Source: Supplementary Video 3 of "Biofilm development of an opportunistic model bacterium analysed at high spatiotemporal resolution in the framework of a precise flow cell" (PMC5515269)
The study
The authors built a flow cell with two inlets, a widening (hyperbolic) channel and one outlet, and used confocal microscopy to film Pseudomonas putida OUS82 on its glass coverslip at four flow rates.

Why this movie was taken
It is the run at 1.5 ml/h per inlet, at 24 °C in M9 medium. The bacteria constitutively express GFP (green). The movie is a collage of 36 separate imaging windows, each about 213 µm wide: columns 1 (upstream, right) to 12 (downstream, left), rows a, b and c across the channel. Flow runs right to left; its speed falls along the widening part (positions 3 to 10). Each window is probably a maximum projection of 14 slices 0.78 µm apart, as in the matching figure. Cycles start every 10 min and each takes about 8 min, so windows are not simultaneous. Clock zero is the start of static inoculation; flow starts at 30 min. The clock runs from 0 h 10 min to 10 h 20 min. Scale bar 100 µm.

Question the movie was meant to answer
How do the amount and arrangement of bacteria on the surface change over time, and do they differ between positions along the channel?

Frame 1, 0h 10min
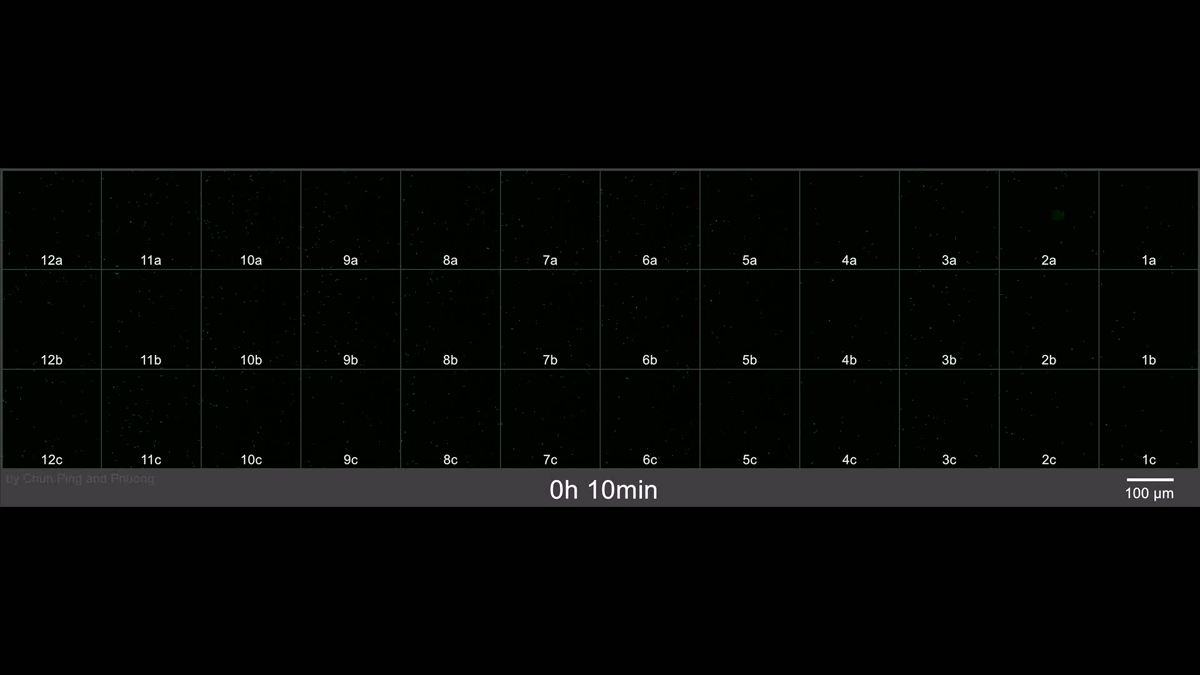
Pseudomonas putida is a rod-shaped soil bacterium that swims with a tuft of polar flagella and can settle on surfaces to build a biofilm. In other work on this species, cells first touch down reversibly, then hold on through the large surface adhesin LapA, which is kept on the cell while cyclic-di-GMP is high and cut loose when it falls, for instance on starvation (PMC5741744). Attached cells divide into microcolonies, and some swim off or are torn away. Flow acts on both sides of this balance: it brings nutrients and oxygen, but also shears cells off and carries them downstream. The widening channel slows the flow along its length, so the experiment can ask whether colonisation differs with position.

At 10 min the bacteria are still in static inoculation, with no flow to select among them. Constitutive GFP marks the cells themselves, not a change in gene activity, and it shows scattered points, probably single cells or pairs, with most of the glass bare and no microcolonies. Columns 6 to 12 already hold about twice as many points as columns 1 to 5, which probably reflects uneven seeding. One larger, diffuse patch in 2a may be a clump. A single frame cannot separate firmly attached cells from those merely settled or swimming near the glass.

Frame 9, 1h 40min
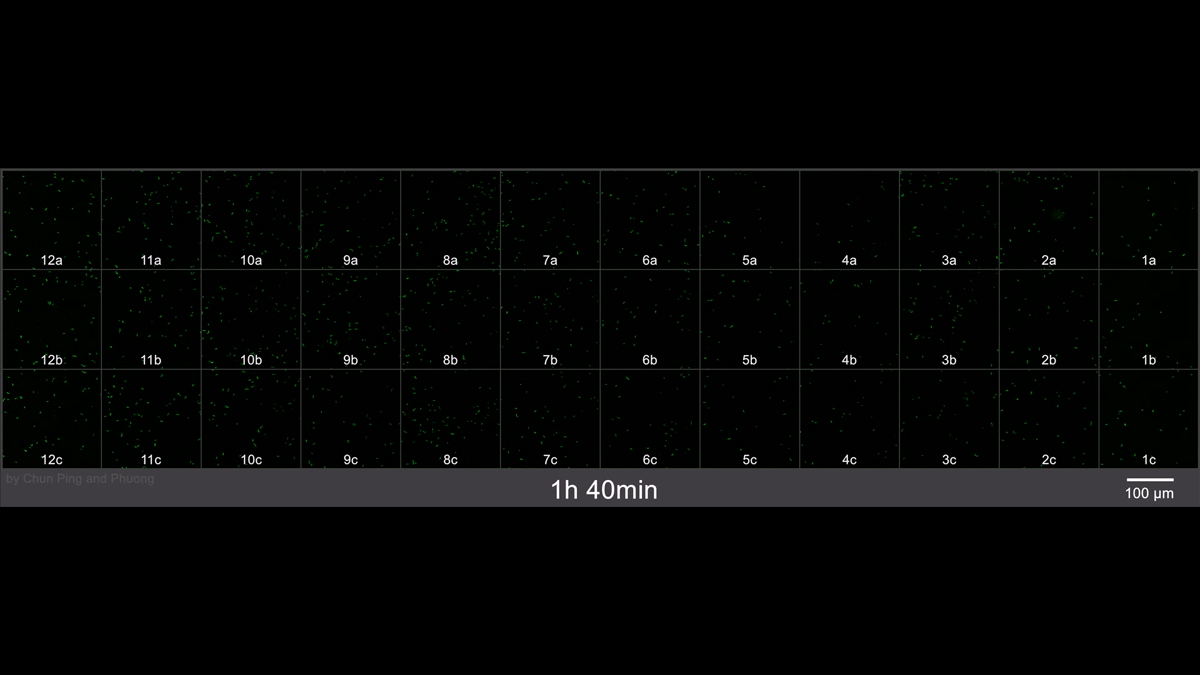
The bacteria are settling into life as attached, growing cells, and the start of flow at 30 min has not swept them away. In 12b and 11b many points keep their places from before or soon after flow began until 1 h 40 min, so these cells are held firmly, probably by LapA, rather than resting loosely.

The cells brighten and look larger, and more become detectable, gradually rather than in a jump. Because GFP is constitutive, this probably reflects recovery from lag: cells elongate, make more protein and begin dividing as fresh medium supplies nutrients and oxygen, which GFP also needs to mature. Better focus, or dim cells crossing the detection threshold, could add to the apparent increase, so it is not a clean measure of division or new attachment.

Cells remain denser in columns 8 to 12 and sparse around 4 and 5, while 3a and 3b hold more. That patchiness, partly present before flow, fits uneven seeding better than flow speed alone. No large microcolonies have formed.

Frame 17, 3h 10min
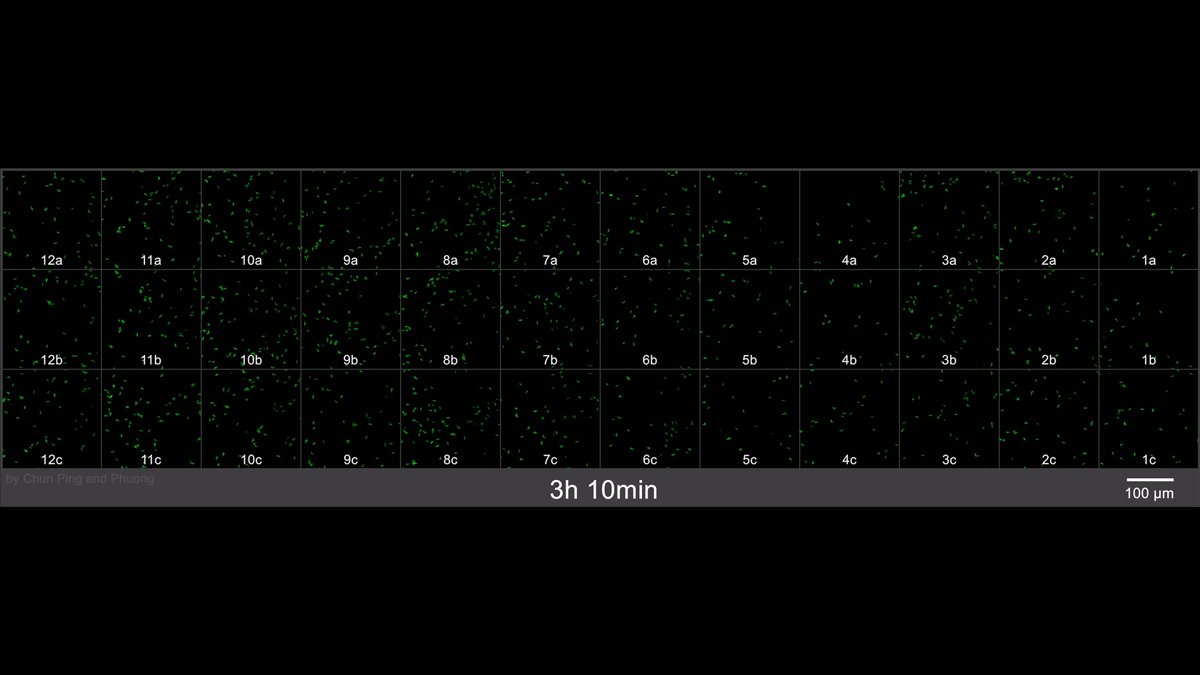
The attached bacteria now grow mainly where they sit, building biomass before they spread. In 9b and neighbouring windows most cells at 3 h 10 min can be matched to cells at 1 h 40 min, in nearly the same positions and groupings, and many look longer and carry more GFP signal. With few clear arrivals or losses, this supports cell growth over recruitment from the flow as the main source of the increase, and it strengthens the case for firm adhesion under shear.

Total signal rises more than threefold over these 90 min, doubling at a broadly steady pace of roughly 50 min rather than switching on late, so the cells are probably already out of lag. Some thicker or paired shapes may be cells near division, but separation of daughters cannot be resolved here. More GFP per cell, or dim cells crossing the detection threshold, could also contribute, since the covered area grows more slowly than the signal.

Upstream and downstream windows all brighten, so no position visibly starves. The patchiness persists: 8 to 12 stay crowded, with 8 and 10 fullest and 12 a little sparser, while 4 stays sparse, so early growth amplifies the founding pattern.

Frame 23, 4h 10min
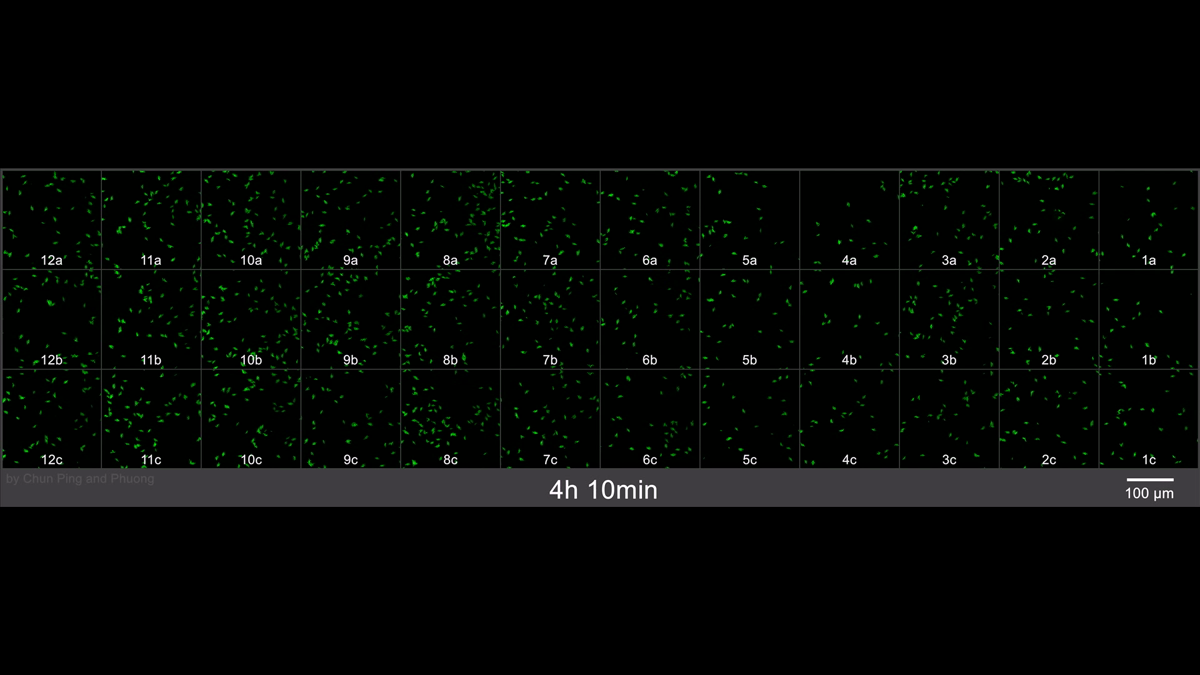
The founding cells keep adding biomass in place, and some are probably beginning to turn into two-cell groups, the first step towards microcolonies. In 9b and at the neighbouring edge of 8b, nearly every cell or small group stays at its site, while many become longer, broader and brighter. The tight group just above the 9b label and the one near the top of 8b fill in, as expected if daughters stay side by side, held by adhesin or matrix. Individual septa are not resolved, so elongation without separation remains possible.

The GFP signal pauses around 3 h 30 min, then climbs, and over the hour it nearly doubles while the covered area grows by about half. That sustained rise fits growth; the pause is probably focus or detection.

Separate objects have hardly increased in number, and bare gaps stay open, arguing against much recruitment or surface spreading. Brightening reaches columns 1 to 12, so the density differences still mostly reflect where founders landed, without a clear effect of local flow speed.

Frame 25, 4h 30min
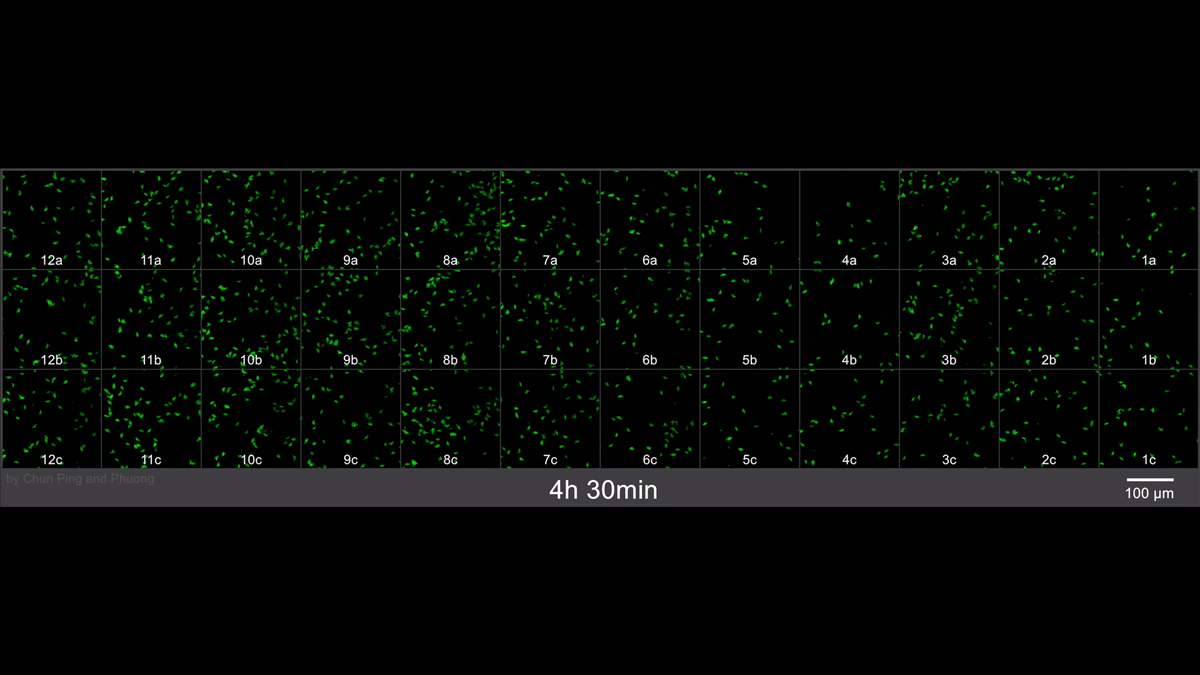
The attached bacteria keep growing in place, and no new phase of colonisation begins in these 20 min. In 9b, the adjoining edge of 8b and the top of 9c, almost every object keeps its site and orientation, while many become slightly fuller or brighter. Across the field the covered area rises by about a fifth and the total signal by more, in even steps from frame to frame. A gain of that size is expected if the biomass doubles in roughly an hour or a little more, which is reasonable for minimal medium at 24 °C, though single divisions cannot be timed.

Many objects measure roughly 10 µm or more against the scale bar, whereas P. putida rods are usually only a few micrometres long. Even allowing for blur, the larger ones are probably already small groups of daughters.

Those groups point in many directions rather than along the flow, and I see no clear loss or arrival, so shear is not visibly rearranging them. The gaps and the sparse column 4 persist, still reflecting where founders settled.

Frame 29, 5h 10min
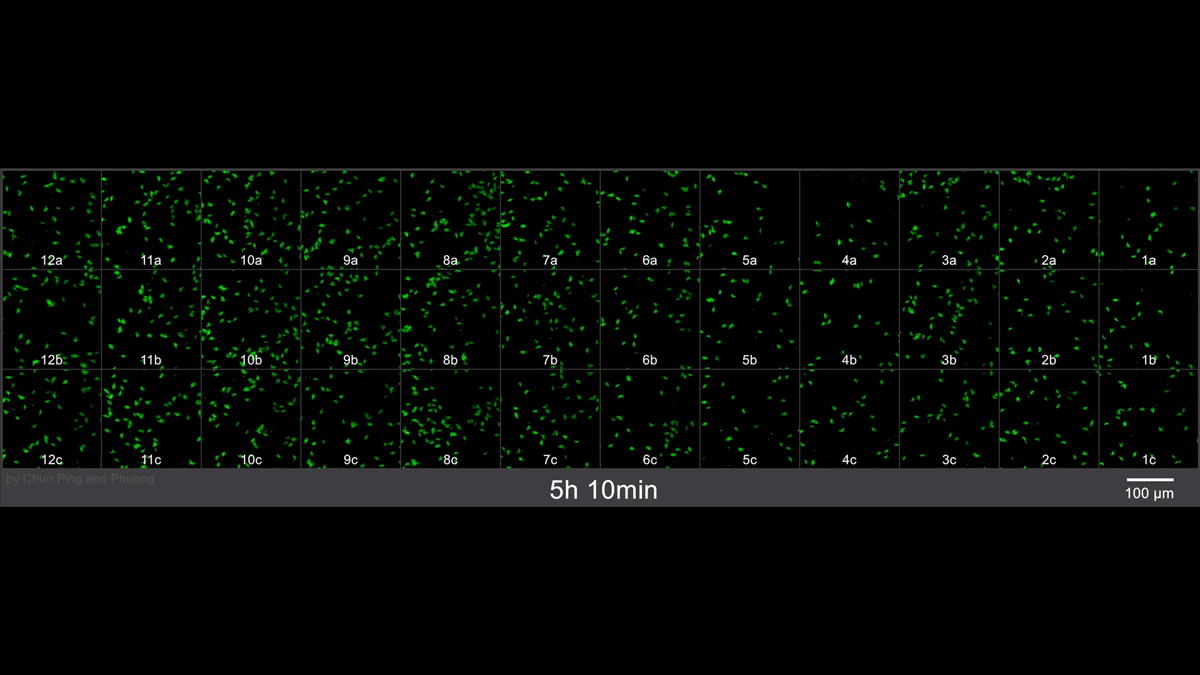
The attached bacteria keep turning nutrients into biomass at their founding sites, and small groups are becoming more compact microcolonies. In 9b, the tight group above the label and the looser one beside it fill in, and so do the groups at the top and edge of 8b. Their members broaden and begin to merge, while their neighbours hold position. Broadening, rather than only lengthening, suggests daughters that stay attached and slide alongside each other, as other rod-shaped bacteria do on surfaces, though individual cells are not resolved and brighter GFP alone also widens a blurred outline.

The signal barely changes at 4 h 40 min, then rises steadily to 5 h 10 min. The covered area still edges up during that pause, so it is probably a small change in focus rather than a halt in growth or a loss of cells.

A few faint specks appear in the gaps of 9b, too few and dim to establish recruitment. The large gaps stay open and column 4 stays sparse, so local growth still dominates, with no visible difference linked to flow speed.

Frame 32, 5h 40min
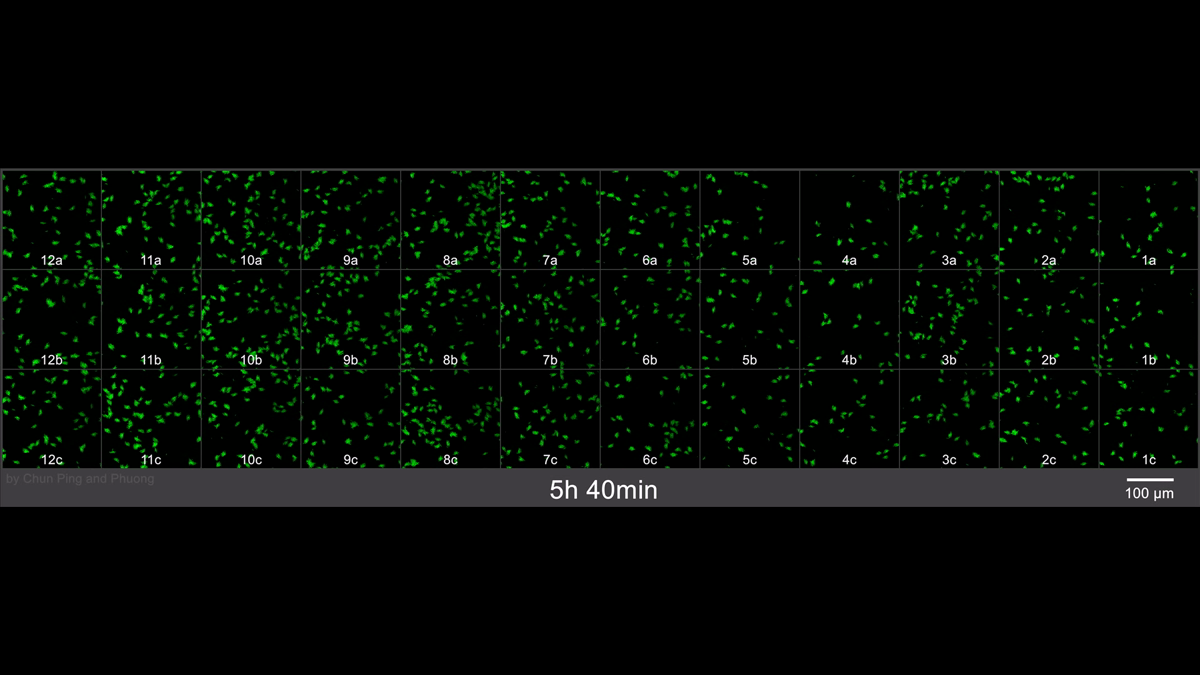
The attached bacteria continue to grow where they settled, and the closest microcolonies are beginning to run together. In 11b the paired groups in the upper part of the window, and the pair near its downstream edge, become slightly fuller by 5 h 40 min. The chain of groups along the downstream edge of 11c looks more continuous. These groups were already separate neighbours, so the larger patches probably combine descendants of several founders, though blur exaggerates contact.

Isolated groups in 11b also thicken a little without moving, so growth does not seem to require close neighbours. The gain is gradual and small, as expected if 30 min is less than one doubling, and single divisions cannot be timed.

I can identify no clear loss, arrival or downstream smearing, so retained daughters still explain the growth better than recruitment. Sparse column 4 and crowded columns 8 to 11 keep their founding contrast, with no separate effect of flow speed visible.

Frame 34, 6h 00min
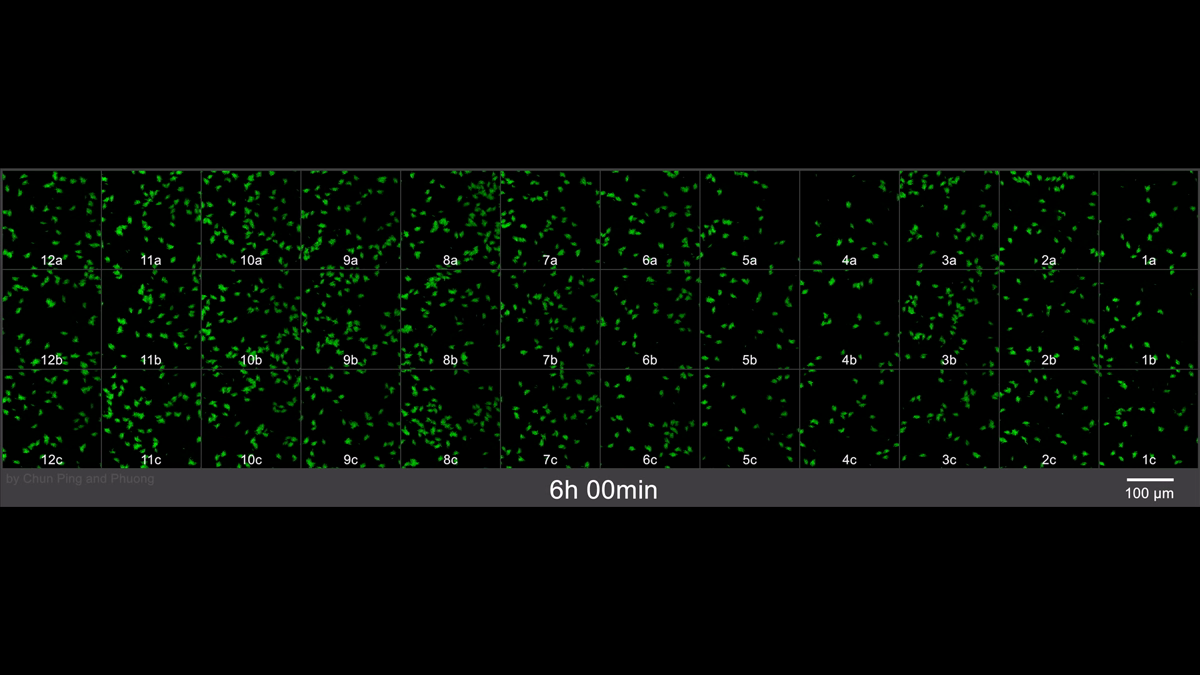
The microcolonies keep enlarging at their founding sites, steadily rather than in a jump. In 9b, the tight group above the label and the looser group beside it look slightly fuller by 6 h, as does the compact group at the downstream edge of 8b, and across the field the covered area rises by about an eighth in these 20 min. Nearly all their neighbours hold position, with no clear arrival or loss. Outlines soften slightly, so part of the gain may be focus, and no division can be timed.

Several larger groups have ragged, pointed edges, probably where rods project from a cluster of daughters. That fits cells pushing outward as they grow while adhesin or matrix keeps them together. If some daughters are also being pushed off the glass, a maximum projection would hide them behind cells already counted, so the covered area may understate biomass.

The gaps in 9b and 9c and sparse column 4 remain open. Cells are therefore not visibly moving out to fill bare glass, and founder density still explains the differences between positions better than flow speed does.

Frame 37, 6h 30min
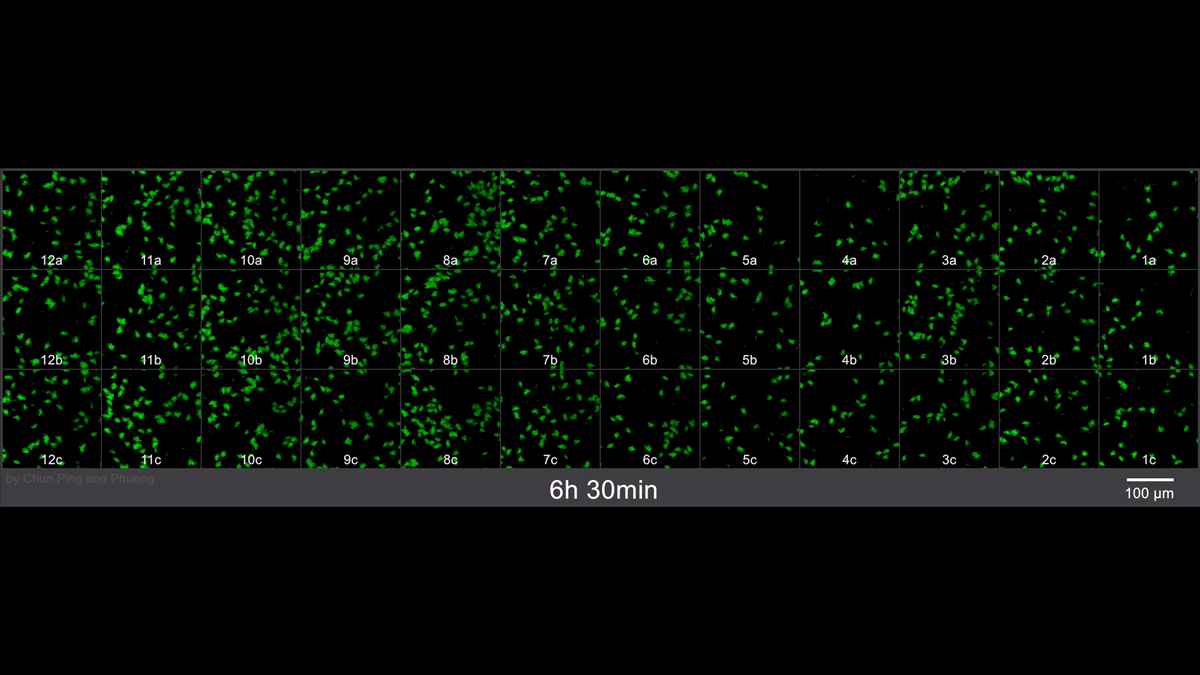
The microcolonies are closing on one another by growing, not by moving together. In 10b, 10c, 11b and 11c, groups become broader by 6 h 30 min while their centres stay put. Along the arc of neighbours in the upper part of 11c, the gaps narrow and some outlines appear to touch. The row of groups in 11b thickens but keeps its spacing. Cells crawling or swimming into aggregates should have shortened those distances, so expansion by retained daughters explains the contact better.

The colonies dim by only about 2% at 6 h 10 min, while their outlines keep growing, so I would not read it as detachment. Over the half hour the covered area rises by nearly a quarter, a steady gain that brightness or focus alone is unlikely to produce.

The ring of groups in 10c thickens but keeps an open centre, so even sheltered bare glass is not quickly recolonised. With fresh medium still arriving, the cells probably keep cyclic-di-GMP high enough to retain LapA, though neither is measured here. Sparse column 4 still keeps its founding contrast.

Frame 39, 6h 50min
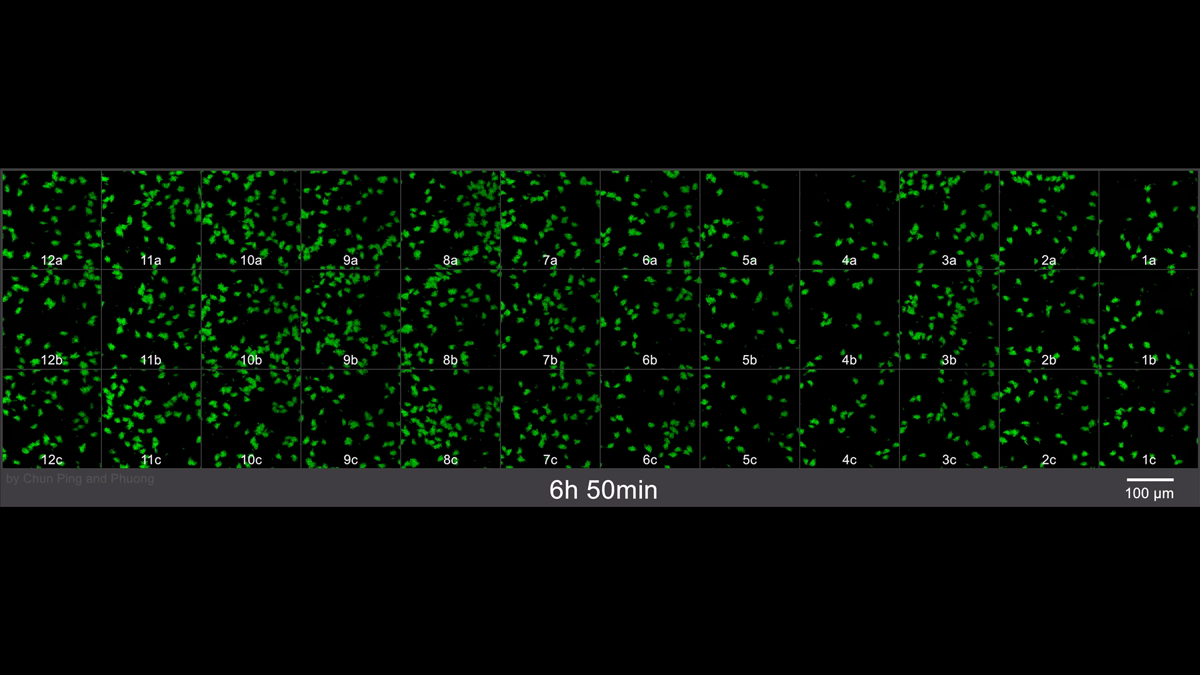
The microcolonies keep growing at their sites, with no new phase in these 20 min. In 9b, 8b and the top of 9c, nearly every group holds its place. The tight group above the 9b label and the compact one at the downstream edge of 8b end slightly fuller, and every window brightens at 6 h 40 min and is brighter still by 6 h 50 min. The covered area rises by about an eighth, similar to the gain over 20 min at around 6 h, so expansion is not yet visibly slowing.

The colonies are not all equal, however: a few slim specks near the top of 9c stay small while groups close by are several times larger. Neighbours this close should share nearly the same medium and shear, so the difference probably lies in the cells' histories. They may be late arrivals, founders slow to leave lag, or sites that lost daughters to the flow; these frames cannot say which.

The open ring in 10c and sparse column 4 persist, so retention of daughters still outweighs spread.

